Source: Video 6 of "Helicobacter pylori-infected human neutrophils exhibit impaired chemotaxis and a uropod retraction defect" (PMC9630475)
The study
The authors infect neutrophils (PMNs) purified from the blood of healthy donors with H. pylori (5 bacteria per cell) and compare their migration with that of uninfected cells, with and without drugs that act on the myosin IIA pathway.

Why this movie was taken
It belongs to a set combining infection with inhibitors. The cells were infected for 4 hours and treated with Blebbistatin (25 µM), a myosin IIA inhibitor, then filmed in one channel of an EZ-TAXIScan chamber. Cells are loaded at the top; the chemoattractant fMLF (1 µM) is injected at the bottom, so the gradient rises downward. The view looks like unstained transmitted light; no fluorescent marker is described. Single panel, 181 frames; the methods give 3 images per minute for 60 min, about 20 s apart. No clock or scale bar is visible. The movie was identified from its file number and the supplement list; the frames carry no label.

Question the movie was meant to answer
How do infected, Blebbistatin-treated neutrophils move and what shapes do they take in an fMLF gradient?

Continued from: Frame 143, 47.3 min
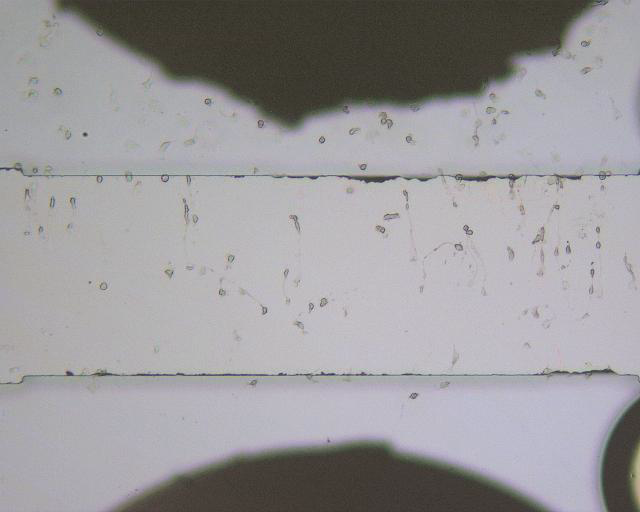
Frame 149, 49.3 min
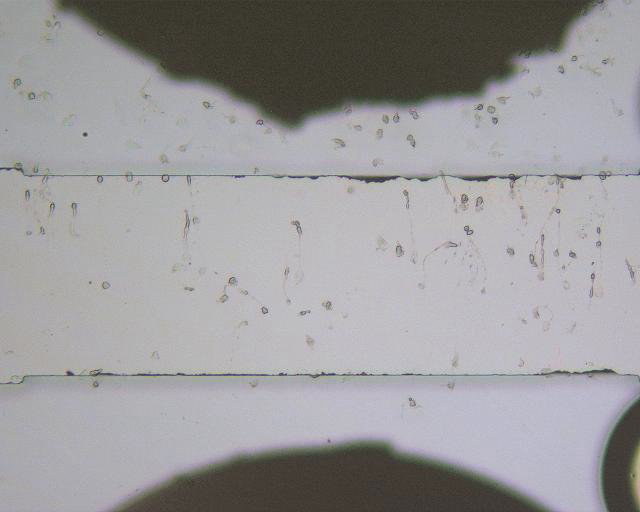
The neutrophils keep the same split: untethered cells go on migrating while anchored ones hold their ground. The two recent newcomers converge just inside the channel, turn ragged where they meet by 48.0 minutes, then separate. One spreads into a pale, probably thin sheet with little advance, while the other becomes compact and moves on toward fMLF. No strand visibly joins them afterwards, so cells can touch without becoming tethered. Contact may have provoked the spreading, though isolated cells also cycle this way.

The rounded body on the arched strand lengthens again from about 48.3 minutes and slides toward the left limb by about 5% of the channel width, while both limb ends stay put. Movement along the strand in either direction suggests renewed protrusion or shifting tension.

Two more cells pass the lip and gain about 12% without visible long tails. The front that had slipped back near mid-lip neither recovers nor retreats further, so push and tether probably balance.

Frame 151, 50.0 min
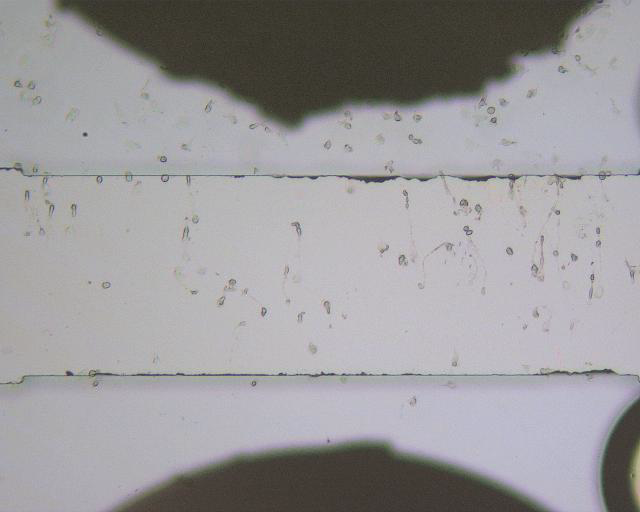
The neutrophils keep cycling between spread and compact shapes, and over these 40 seconds the reshaping outpaces travel. The newcomer that had become a pale sheet gathers toward one side into a darker body, a thin remnant still spread beside it, while advancing only about 2% of the channel width. Its compact partner gains about 5% and broadens. Recovery from the sheet shows that loss of a confined front is temporary; actin turnover, membrane tension or residual myosin II could draw it in.

The body on the arched strand shortens into a rounder form without sliding farther along it, so its earlier lengthening looks more like reversible reshaping than steady travel.

Anchored cells stay held: the mid-lip front and both arch limbs barely move, and their strands neither snap nor visibly shorten. Some untethered cells near the lip gain 2–4%, while a pale cell on the loading side approaches the lip obliquely and turns ragged.

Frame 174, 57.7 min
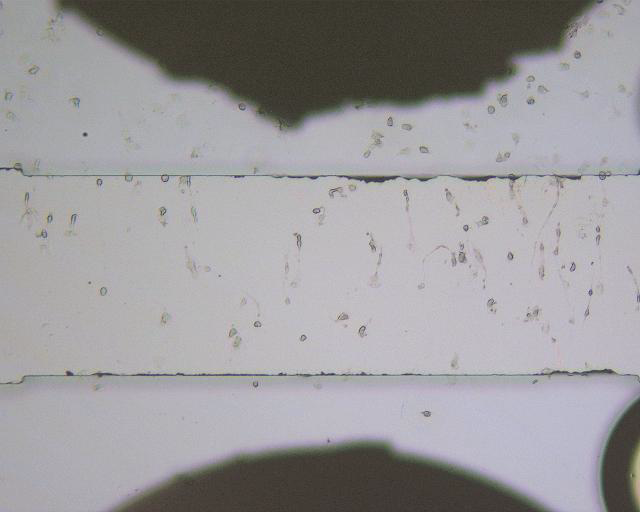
The neutrophils can become tethered after entering freely, so tail retention is not fixed at the lip. The newcomer that gathered from a pale sheet bends into a hook by 51.3 minutes, then stretches between a held rear and a slow, broad front. Its partner gains about 35% of the channel width even though it too stretches across the gradient at 56.0–57.3 minutes, then gathers up again by 57.7. Spreading may build adhesions that weak myosin II cannot peel away, but the two cells show that it does not always do so.

A later newcomer reaches the held rear by 57.7 minutes and lines up with it, so some swellings along strands are separate cells.

Cells meeting near the arched strand turn ragged; one leaves and crosses nearly half the channel, while others linger. The arch body moves slightly toward its right limb as the left tip stays fixed. The strand over the lip now clears it, showing late release.

One cell past mid-channel gains ground until about 55 minutes, then its body shifts back about 5% into a pale limb that had appeared behind and beside it. That retreat therefore looks like a switch between two protrusions, or recoil toward a held one, rather than stalling without a tether.

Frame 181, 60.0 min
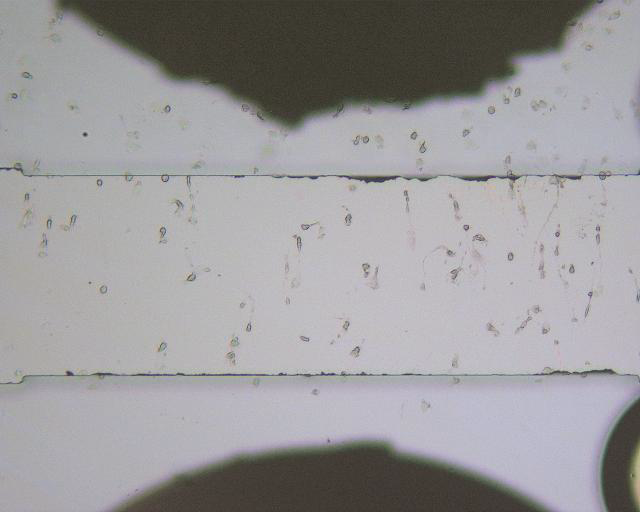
The neutrophils end the hour still sensing fMLF but resolving their shapes unevenly. Just inside the lip, one cell stretches across the gradient at 57.7–58.3 minutes, then swings one end toward the source and gathers into a compact body by 60 minutes, gaining about 14% of the channel width. Losing a single front therefore need not create a lasting tether; actin turnover, membrane tension or residual myosin II could bring in the spare limb.

The newcomer aligned with a held rear ends beside the tethered cell's slow front, so the pair shortens with little net advance. On the arched strand, the body draws back about 3% toward the strand and rounds up while the left tip stays anchored; the ragged cell that had touched it pulls away obliquely. The long-strand cell near mid-lip also keeps its rear held, whereas several compact cells deeper in gain 10–14%.

Overall, guidance and protrusion persist while rear release and front selection falter, consistent with weak myosin II. The study's companion movies point the same way: tails this long also form in uninfected cells given Blebbistatin, while infected cells without it mostly stay compact. One movie per condition cannot settle what infection adds.

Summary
Human neutrophils read fMLF through the receptor FPR1, push out an actin-driven front, and normally use myosin IIA to confine that front and detach the rear; losing RhoA–myosin activation alone impairs uropod retraction in mouse neutrophils (PMC3808352). Here the front worked and the rear lagged. Most cells sat round at the lip at 0 min, entered within about a minute, and the first had crossed a fifth to just over a quarter of the channel by 5 min on nearly straight paths. Long tails appeared from 2.7 min and were common by 9–17 min. Some were released late, from about 11 min, and a released cell could draw a new tail. The most tethered leading cell compacted by 34 min and then crossed the far edge. Others stayed held to 60 min.

From about 20 min, cells that had advanced far often spread, became lobed or formed two fronts, then often rebuilt one. The first cell touched the far edge at about 29.7 min. Some bodies or fronts slipped back, from about 37 min onward. New cells kept entering throughout, and several without visible tails crossed quickly.

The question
The movie answers the descriptive question clearly: the cells migrate toward fMLF, but unevenly. Their shapes include compact ovals, long beaded tails (17.3 min), broad or ragged sheets (22–26 min), dumbbells and hooks (29.7–34.7 min), and arches with two limbs. Arches had two origins: single cells opening two fronts (about 30 min), and strands of separate cells catching on each other (from about 27 min). Tailed cells generally advanced more slowly than untethered ones, and several stalled.

The causal question needs the companion movies. Uninfected Blebbistatin-treated cells (Video 5) draw similar long tails, and their front runners near the far edge at about 26–27 min. Infected cells without drug (Video 2) show few, mostly short tails and reach it by about 13 min. Infected cells given a ROCK inhibitor (Video 8) also grow tails. Weak myosin II is therefore the likely source of the tails and slow crossing. With one movie per condition, what infection adds remains open.

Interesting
First, a hooked cell changed its leading limb: the lagging limb drew level with the original front by about 38 min and passed it, while that front paled and was left behind. I am fairly sure this was one cell, since it entered as one body. In HL-60 cells, a ROCK inhibitor makes the rear more responsive and reversals more frequent (PMC8595366), so myosin II may lock in which end leads. A membrane dye with a nuclear stain and a Rac or PI3K reporter would test this.

Second, one tethered front slipped back about 4–6% of the channel width by 47.3 min while its rear stayed fixed, suggesting stretched-membrane tension can overcome actin pushing. The front is faint, so I am only moderately sure of the retreat and unsure of its cause. Membrane-tension probes, cutting the strand with a laser, or integrin blockade could test it.

Third, swellings on strands were not all alike. One left its strand as a free cell at about 19 min, probably a second neutrophil on the first one's track, whereas the leading cell's swelling rejoined its front by 31–34 min and crossed as one body. Tethered cells may thus lay tracks for others. A nuclear stain and mixing two dye-labelled populations would separate the cases.

